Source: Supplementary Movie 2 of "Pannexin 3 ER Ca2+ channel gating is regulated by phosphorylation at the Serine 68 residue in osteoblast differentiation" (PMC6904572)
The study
The authors use C2C12 cells, a mouse line that can be induced towards bone-forming cells, to ask how the different channels formed by Panx3 (hemichannels, gap junctions and ER calcium channels) are controlled, comparing normal Panx3 with a version mutated at one serine (Ser68Ala).

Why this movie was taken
It belongs to a test of gap junction activity. The cells stably carry the pEF1/Panx3 expression vector; companion movies show the empty vector and Ser68Ala. Cells were loaded with the calcium indicator Fluo-4 (brighter when calcium rises) and caged calcium (NP-EGTA), then kept in calcium-free HBSS. A two-photon laser at 730 nm was focused on a single cell to release the caged calcium. Single panel, false colour; the scale appears to run from blue (low) through green to yellow and red (high), but no colour key is given. 49 frames; frame interval and scale not stated, no clock printed. Which cell was targeted, and in which frame, is not marked.

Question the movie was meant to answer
How does the Fluo-4 signal behave over time in the targeted cell and in the cells around it?

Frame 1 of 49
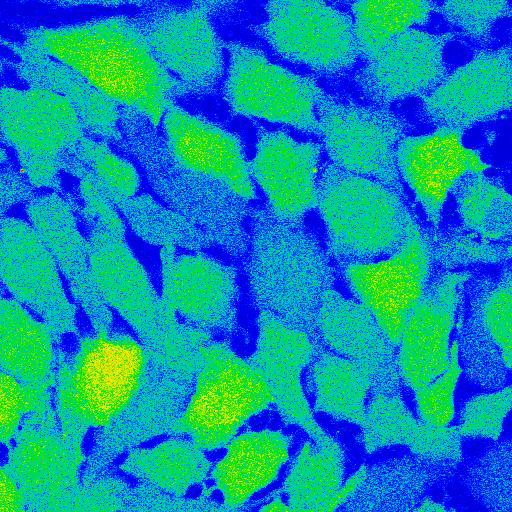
These C2C12 cells form a nearly confluent sheet, with many neighbours pressed together and only narrow cell-free gaps between them. Close contact matters because a gap junction needs channels docked across two touching membranes, although contact alone does not show that the cells are coupled. Panx3 has been reported to form such junctions, as well as surface hemichannels and ER calcium channels, and C2C12 cells probably also carry connexins, hence the empty-vector comparison.

The laser will split NP-EGTA in one cell and free calcium there. If open junctions join it to its neighbours, calcium, or a messenger such as IP3 that empties their ER, could pass across and raise their Fluo-4 signal after a delay. Calcium-free HBSS largely removes entry from outside, but released ATP or Panx3 in the ER could also contribute to a neighbour's rise.

For now the sheet looks to be at rest: most cells hold low to intermediate Fluo-4 signal, and no cell stands out at the top of the scale. The scattered brighter cells are mostly compact, so they probably contain more dye or are thicker. Fluo-4 is not ratiometric, so these differences need not mean higher calcium; each cell is best compared with its own starting level.

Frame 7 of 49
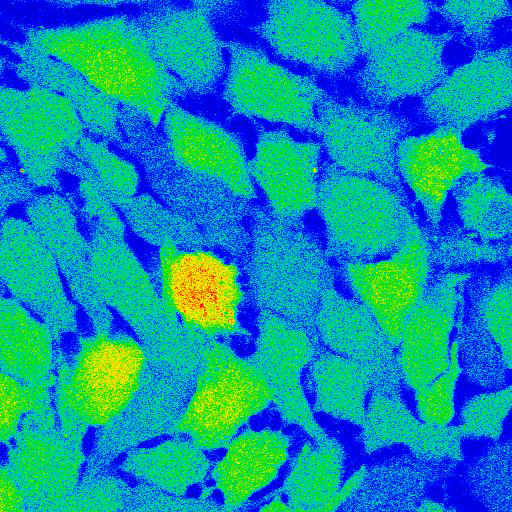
The targeted cell has now been uncaged: one cell bordering a cell-free gap sits at its resting level through frame 5, then rises almost throughout its body to near the top of the scale in frame 6 and stays there in frame 7. The tiny dark spot inside it in frame 6, almost refilled one frame later, probably marks the laser focus, where Fluo-4 was briefly bleached and replaced by diffusion, though slight local damage is possible. Small bright grains begin to stand out in its cytoplasm in these same two frames, so some organelles or trapped dye respond at once.

Freed calcium probably spread through the cytoplasm faster than the frames can resolve, perhaps amplified by ER release through IP3 receptors or Panx3. With almost no calcium outside, entry is an unlikely source. The rise also reveals a thin margin of the target reaching into the gap, so the gap is narrower than it looked at rest.

Most adjoining cells keep their starting signal. A narrow strip along one flank is the exception: it climbs in frame 6 and again in frame 7, although the target has already passed its peak. A plain edge of the target should have jumped with it, so the strip is more likely a neighbour's process that is receiving the first signal where it touches the target.

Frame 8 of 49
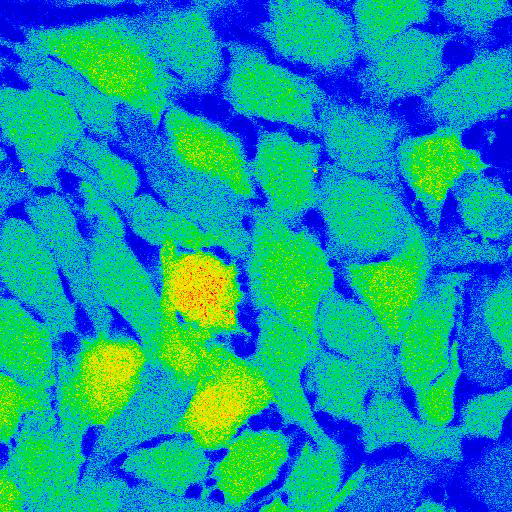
Calcium signalling has now reached the targeted cell's neighbours, two frames after uncaging. The cell just beneath it, the already bright cell beyond that, and the large cell across a narrow gap all rise, while the cell above brightens mainly along the edge facing the target. Most distant cells keep their starting level, so this is a local response, and the elongated neighbour on the other flank barely changes, so it is uneven too. The flank strip brightens further and looks continuous with the cell beneath, so it may belong to that neighbour rather than to the target's own edge.

The target stays near the top of the scale while whole neighbours light up, which suggests that they release calcium from their own ER, probably triggered by IP3 or calcium crossing junctions. A near-saturated indicator could hide some loss from the target, however. Released ATP remains possible, especially for the cell across the gap, although that cell could touch the target outside the focal plane.

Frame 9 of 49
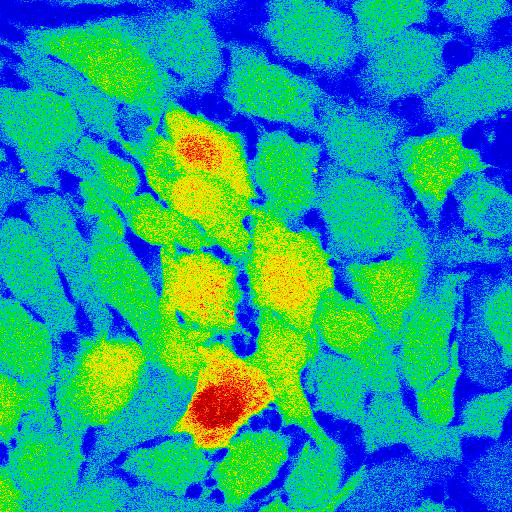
The calcium response has become a wave that reaches beyond the first ring of neighbours. The cell above the target, which brightened along its facing edge one frame ago, is now raised throughout, and two cells beyond it have risen steeply. The large cell across the gap now about matches the target, with smaller rises in the cells bordering it. The bright cell below reaches the top of the scale, although it started brighter, so its excess over the target may partly reflect dye content.

Meanwhile the target has dimmed only slightly. Calcium simply leaking from one cell should weaken with each cell it enters, so these large distant rises strengthen the case for each cell releasing its own ER stores, probably through IP3 receptors, possibly with Panx3.

The elongated flank neighbour rises only modestly, and a dim cell beside the brightest one stays low. Patchy coupling could explain this, but so could uneven ATP receptors or ER stores, so junctional spread remains unproven.

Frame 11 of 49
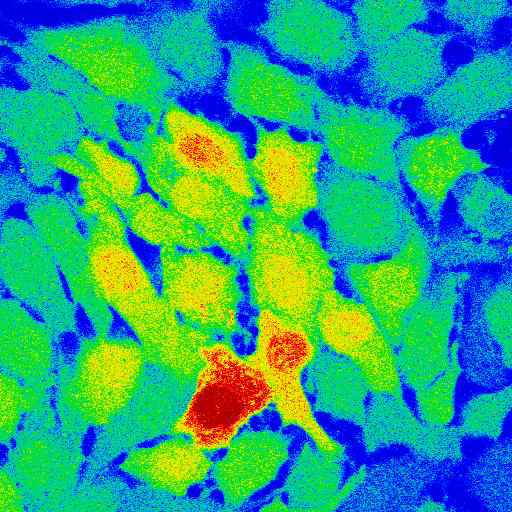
The calcium wave keeps moving outward, with cells joining one after another while those that fired first begin to recover. By frame 10 the branched cell beside the brightest one and the cell next to it have risen sharply. A cell beyond the upper group climbs slightly, then steeply by frame 11, when a cell below the brightest one also joins. Such late, large rises, while the target and the large cell across the gap fade, fit ER release in each cell better than calcium draining from the target. The fading probably reflects SERCA pumps refilling the ER and plasma-membrane pumps exporting calcium.

The elongated flank neighbour now responds strongly, and its lit body looks continuous with the "cell beneath" the target. These may be one cell, whose near end rose first and whose far end followed.

Several cells touching responders stay low, and the dim cell beside the brightest rises only slightly. Uneven coupling, ATP sensitivity or ER stores could each explain this.

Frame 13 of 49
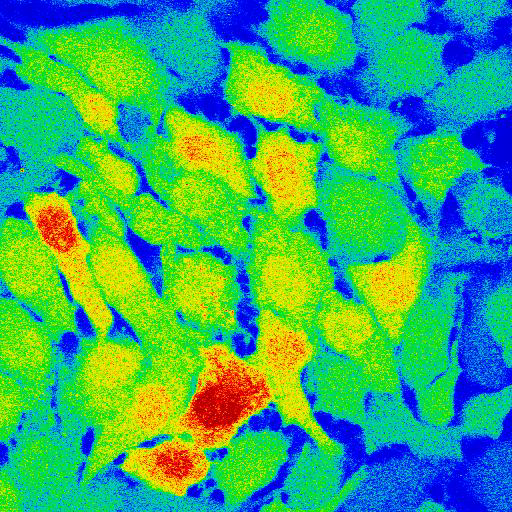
The calcium wave is now recruiting a further ring of cells. An elongated cell outside the flank neighbour is low in frame 11, rises steeply in frame 12 and nears the top of the scale in frame 13, and the cell touching it starts up in frame 13, which brings the wave to the flank-side edge of the field. The cell below the brightest one, already half raised in frame 11, is near the top by frame 12, while cells beyond the upper group and on the far side rise more moderately. Large responses this late and this far out, while the target and the flank neighbour fade, again suggest that each cell empties its own ER.

The dim cell beside the brightest one finally responds, so its earlier quiet was largely delay. It may have needed several frames of IP3 or calcium build-up to pass the release threshold, through weak junctions or slowly arriving ATP.

Recruitment stays patchy: a large round cell on the far side rises only slightly as cells around it respond more strongly, and a cell next to the late responder below barely changes. Diffusing ATP should reach such neighbours at similar times, but unequal receptors or ER stores could still explain this.

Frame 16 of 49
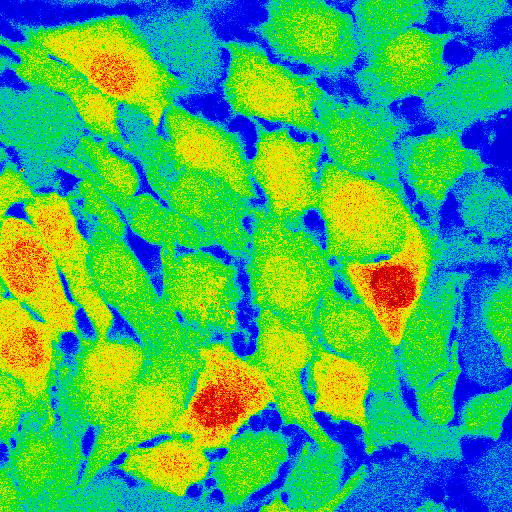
The calcium wave is still being relayed outward as its centre recovers. On the flank side, the cell touching the outer elongated responder, already part-raised in frame 13, surges in frame 14, and the next one along trails it by about a frame, reaching its plateau by frame 16, while the elongated cell itself fades. This order suits junctional spread, though slowly diffusing ATP could produce a similar sequence. A large bright-starting cell beyond the upper group also fires over frames 14–16, and so does a small cell beside the branched one.

On the far side, a triangular cell that had been rising since frame 11 accelerates to the top of the scale over frames 14–15, probably because IP3 or calcium pushed its ER past a release threshold. Its strongest signal fills the nuclear region, where calcium probably enters through nuclear pores, but that region was already brighter at rest, so the thicker cell body or dye binding may explain it.

The large round cell beside it, a weak responder earlier, climbs steadily through frame 16, so it was mostly delayed rather than unresponsive. That weakens its value as evidence against ATP. Other cells beside responders, including the one below, still barely change, so sensitivity or coupling remains uneven.

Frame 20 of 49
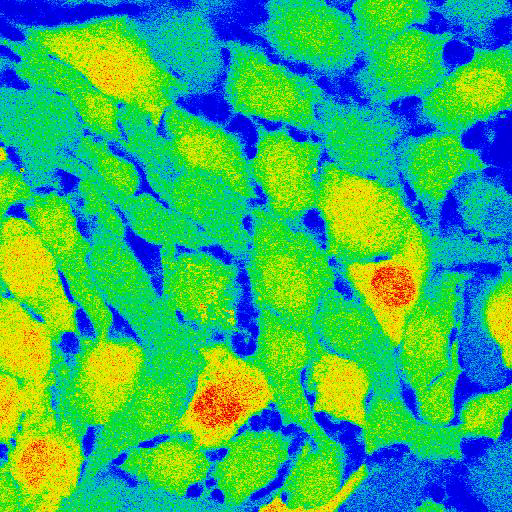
The wave, already at the flank-side and upper edges of the field, now reaches the far and lower edges while the first responders recover. A low cell next to the flank-side responders climbs through every frame to near the top of the scale, and one far out beyond the upper group rises steadily, most strongly over its nucleus. Cells at the lower edge are climbing too. These rises take several frames, unlike the early jumps, so the trigger, IP3 or ATP, probably arrives more weakly this far out.

On the far side, a cell at the field edge brightens strongly although the cell between it and the responders stays low. Released ATP could skip a cell this way, but so could junctional IP3 crossing a cell that barely releases calcium, or contacts outside the field.

The target's grains, present since uncaging, stand out more clearly as its cytoplasm dims. They could be organelles still holding calcium, perhaps mitochondria, or trapped dye, so its cytosol may have recovered further than its average signal suggests. The triangular cell is still high mainly because it fired late; the brightest one loses its signal somewhat more slowly than the target did.

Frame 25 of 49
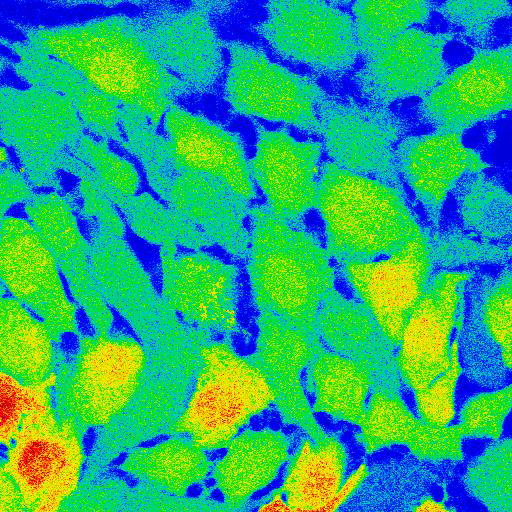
The calcium wave is now confined to the margins while most of the sheet clears its calcium. In the upper flank-side region, responders drift back together with no second rise, probably as SERCA and plasma-membrane pumps outpace ER release. The triangular cell has also lost more than half of its rise.

Several late cells are still releasing calcium. One below the responders, halfway up in frame 20, reaches its maximum by frames 24–25, and another at the lower edge climbs from low to high over the same frames, so cells there that barely changed before were delayed. On the flank side, one cell peaks around frames 22–23, and the edge cell touching it climbs to the top by about frame 23 and is still there.

The cell bordering the triangular one, creeping up since about frame 16, peaks only now, although the more distant field-edge cell was high by frame 18; the low cell between these two stays low. Distance alone therefore does not set the timing: uneven sensitivity or coupling must contribute, which still does not separate junctional IP3 from ATP. A very dim cell at the far lower corner begins a slow rise, so a dim start does not by itself hide a response.

The target's grains persist as its cytoplasm dims, consistent with organelles holding calcium or with trapped dye.

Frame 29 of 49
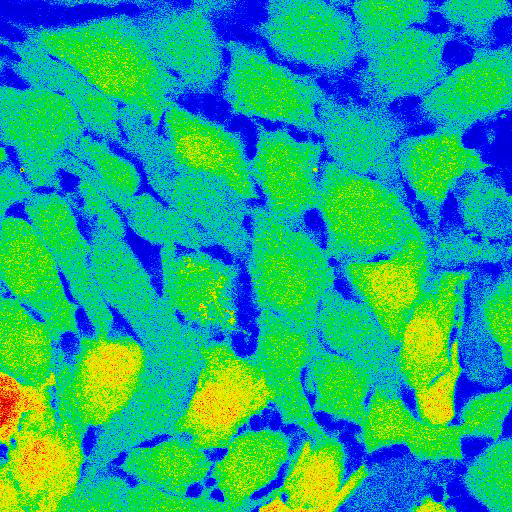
The sheet is now mainly recovering, with calcium removal outpacing release and no clear new responder, although the dim cell at the far lower corner completes its slow rise around frame 28. The triangular cell and the brightest cell below the target both fade gradually. On the flank side, the cell that peaked around frame 23 falls steadily, while the field-edge cell touching it stays near the top, so the two recover one after the other. The later firing of the edge cell may be the whole reason, but differences in SERCA or plasma-membrane pumping, or lingering IP3, could add to it. A third cell, in the corner beyond them, is still creeping up.

In several fading cells the nuclear region stays brightest. It was also brighter before the wave, by about as much relative to the cytoplasm, so this need not mean calcium lingering in the nucleus; a thicker cell body or brighter Fluo-4 there would suffice.

The target's grains keep their places and stand out against its dimmed cytoplasm, again favouring organelles or trapped dye over cytosolic calcium. The low cell on the far side still has not responded, so even this long delay did not recruit it; weak coupling, poor ATP sensitivity or low ER stores remain possible. Poor dye loading alone is less likely, because the equally dim corner cell gave a visible rise.

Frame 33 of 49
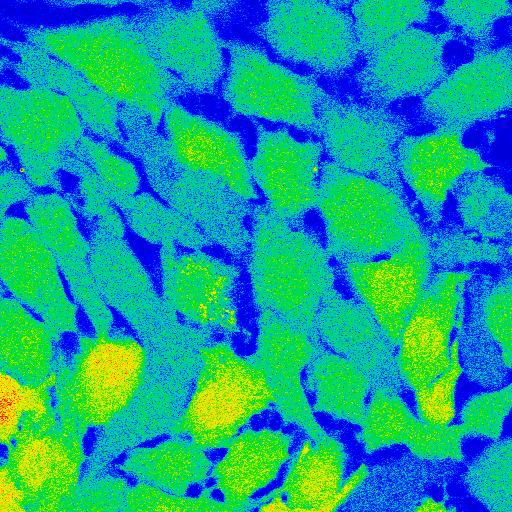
The sheet keeps clearing its calcium, with no new responder and no second wave. The late flank-side cell at the field edge that had stayed near the top of the scale now falls too, while the cell touching it dims further, so its earlier lag was mainly a delay. The corner cell beyond them, a late and slow responder, is still edging up against the general trend. The triangular cell, its bright neighbours on the far side and the brightest cell below the target also fade gradually. SERCA and plasma-membrane pumps probably drive this; calcium exported into calcium-free HBSS cannot easily return to refill the ER, which may help prevent renewed release. Bleaching probably adds little, since cells that never responded hardly dim.

One compact flank-side cell barely changes. It has gained only slightly since the start, so heavy dye loading probably explains most of its brightness.

The target's grains neither move nor fade quickly. Mitochondria usually release calcium as the cytosol recovers, so their persistence leans slightly towards trapped dye, though slow organelle release remains possible. The low far-side cell stays unresponsive.

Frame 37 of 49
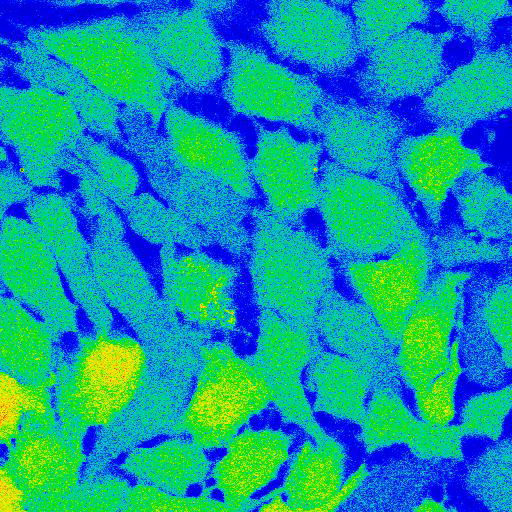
The sheet is still slowly clearing its calcium, with no new responder and no second wave. The late edge cell on the flank side, the brightest cell below the target and the triangular cell with its bright neighbour all dim a little further, and the slow corner cell on the flank side finally stops rising at about frame 35. This gradual decline fits pumps outpacing a weakening ER release. The compact flank-side cell drops only slightly, and the low far-side cell stays low.

The target's grains hold their places and brightness while no other responder shows a comparable cluster, even after a similarly large Fluo-4 rise. Dye trapped in organelles during loading should probably appear in more cells, so the earlier lean towards trapped dye now looks weaker. Something particular to the target is more likely, perhaps mitochondria overloaded by the abrupt uncaging or organelles altered by the laser, though uneven dye trapping cannot be excluded.

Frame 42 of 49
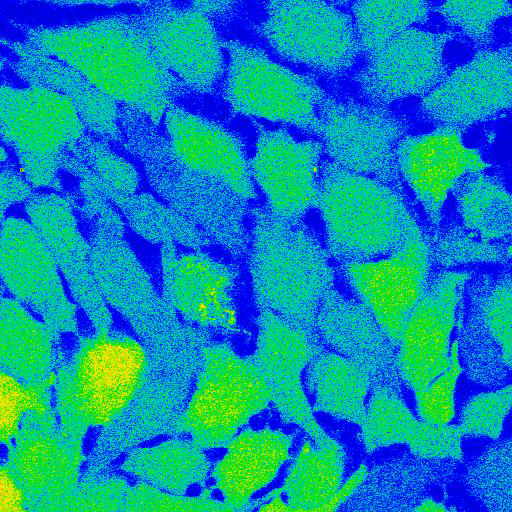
The sheet continues to clear its calcium, with no new responder and no second wave. The remaining high cells all decline gradually: the edge cell on the flank side loses its highest signal, and the nuclear regions of the triangular cell and its neighbour now stand out no more than they did at rest. The compact flank-side cell dims slightly back to its starting level, so it probably gave only a small rise on top of heavy dye loading. The cell above the target also returns to its starting level. Bleaching is unlikely to account for much of this, because cells that never responded lose very little over the same frames.

The target's grains keep their places and lose at most a little signal, far more slowly than its cytoplasm did, which still leaves calcium-holding or laser-altered organelles and trapped dye open. A thin strand runs from its lower corner into the gap. It lit up with the target at uncaging and has been visible since, so it is probably a fine process or retraction fibre of the target rather than something new. The low far-side cell still does not respond.

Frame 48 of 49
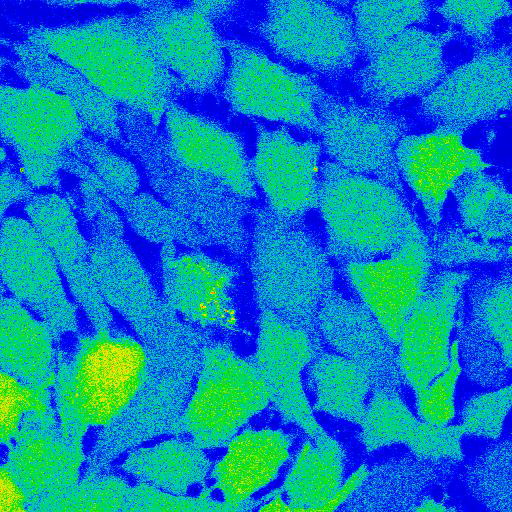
The sheet is close to a new resting state: calcium removal continues slowly, with no new responder and no second wave. The triangular cell and the brightest cell below the target lose a little more and now lie below their starting level. The large cell across the gap, an early responder, dims slightly and only now reaches its starting level, so its recovery is finishing. Cells that never responded change much less, so bleaching explains little of this; calcium lost from the cells into the calcium-free medium, or dye loss, could leave responders dimmer than they began.

The compact flank-side cell settles at about its starting level, which fits heavy dye loading with a small response. Some of the last responders, at the flank-side corner and lower edge, remain above their starting level.

The target's grains stay in place and at least as distinct as before, with its cytoplasm low, so they are not following cytosolic recovery. The low far-side cell never responded.

Overall, one uncaged cell set off a delayed, patchy, relayed wave that then faded. Whether Panx3 junctions carried it depends on the empty-vector and Ser68Ala movies, and ATP remains possible.

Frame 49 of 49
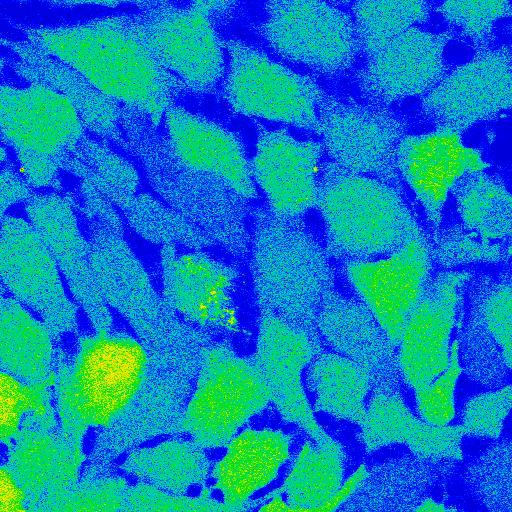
The sheet does not visibly change in this last frame: no cell joins the response and none fires again. Any remaining calcium removal is too slow to see from one frame to the next. The triangular cell and the brightest one below the target, although still among the brighter cells, lie below the level at which they started, and the compact flank-side cell is about level with its start, so their brightness reflects dye or thickness rather than calcium that is still raised. Only some late responders at the flank-side corner and lower edge remain above their own start, so their recovery is probably unfinished.

The target's grains keep their places within a low cytoplasm, and their slightly weaker peaks are no larger than frame-to-frame flicker, so their nature stays open.

The movie therefore ends with a single wave and no oscillation within the recorded time. That fits one brief trigger followed by ER release that was not sustained, probably helped by the lack of outside calcium to refill stores, but it does not separate junctional spread from ATP.

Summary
Uncaging in one Panx3-expressing C2C12 cell set off a single calcium wave through a sheet in close contact. The cells rested through frame 5. The target rose almost throughout its body in frame 6, a strip touching it climbed over frames 6–7, its neighbours responded clearly in frame 8, and cells beyond them in frame 9. The wave met the flank-side and upper edges of the field by about frames 13–14 and the far and lower edges from about frame 18, with late cells peaking at frames 25–28 and one slow corner cell at about 35. Large distant rises while the centre faded suggest that each cell released its own ER calcium, probably triggered by IP3 or calcium crossing junctions, or by released ATP. Calcium-free HBSS makes entry unlikely as the main source.

Calcium then cleared, probably by SERCA and plasma-membrane pumps, with no second wave. Many early responders end below their starting level, while some late ones at the flank-side corner and lower edge are still above it.

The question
The movie answers the descriptive question clearly. The target's Fluo-4 signal jumps in frame 6, stays high to about frame 9 and then declines, leaving bright grains. Its neighbours follow in sequence, and about two thirds of the cell area is raised at frame 20. Within the cell above and the cell beneath the target, the side touching the target rises first. Timing is uneven, and several cells, including the low far-side one, never clearly respond.

The companion movies suggest that the spread depends on Panx3. With the empty vector, only about 2% of the cell area is raised at frame 20, essentially the target and its immediate surroundings. With Ser68Ala, a wave still spreads, but it is weaker and shorter: about 46% is raised at frame 13 and 9% by frame 20. These are single movies with unknown relative timing, dye loading and display gain, and the empty-vector sheet is less dense. They do not show that gap junctions carried the signal: ATP and ER-located Panx3 remain possible, and pannexins as intercellular channels are disputed (PMC4896274). Without a frame interval, no speed can be given.

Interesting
1. The target's grains are absent before uncaging, begin to appear in frames 6–7 and persist to frame 49 as its cytoplasm clears. No measured responder that was not uncaged develops them, while the uncaged Ser68Ala cell also ends with bright spots, one of them present from the start. They may be calcium-loaded mitochondria or laser-altered organelles; dye already trapped but dark at rest is also possible. Confidence is high that they follow uncaging, low on identity. Test: a mitochondrial marker, and the same laser dose without NP-EGTA.

2. Neighbouring cells differ greatly in delay, and a field-edge cell fires while the low cell inside it stays silent. Coupling, ATP sensitivity or ER stores may vary. Dim loading alone is a weaker explanation, because an equally dim corner cell responds. Confidence is high in the pattern, low in the cause. Test: apyrase, gap junction and IP3 receptor blockers, then ionomycin to check dye and ATP to check sensitivity.

3. Many early responders finish dimmer than they began, whereas most cells that never clearly responded end close to their start and late responders lie at or above it. Shared bleaching should not sort cells this way, so early responders may have lost calcium into the calcium-free medium, or lost dye. Confidence is moderate in the pattern, low in the cause. Test: repeat with outside calcium restored, using a ratiometric indicator.

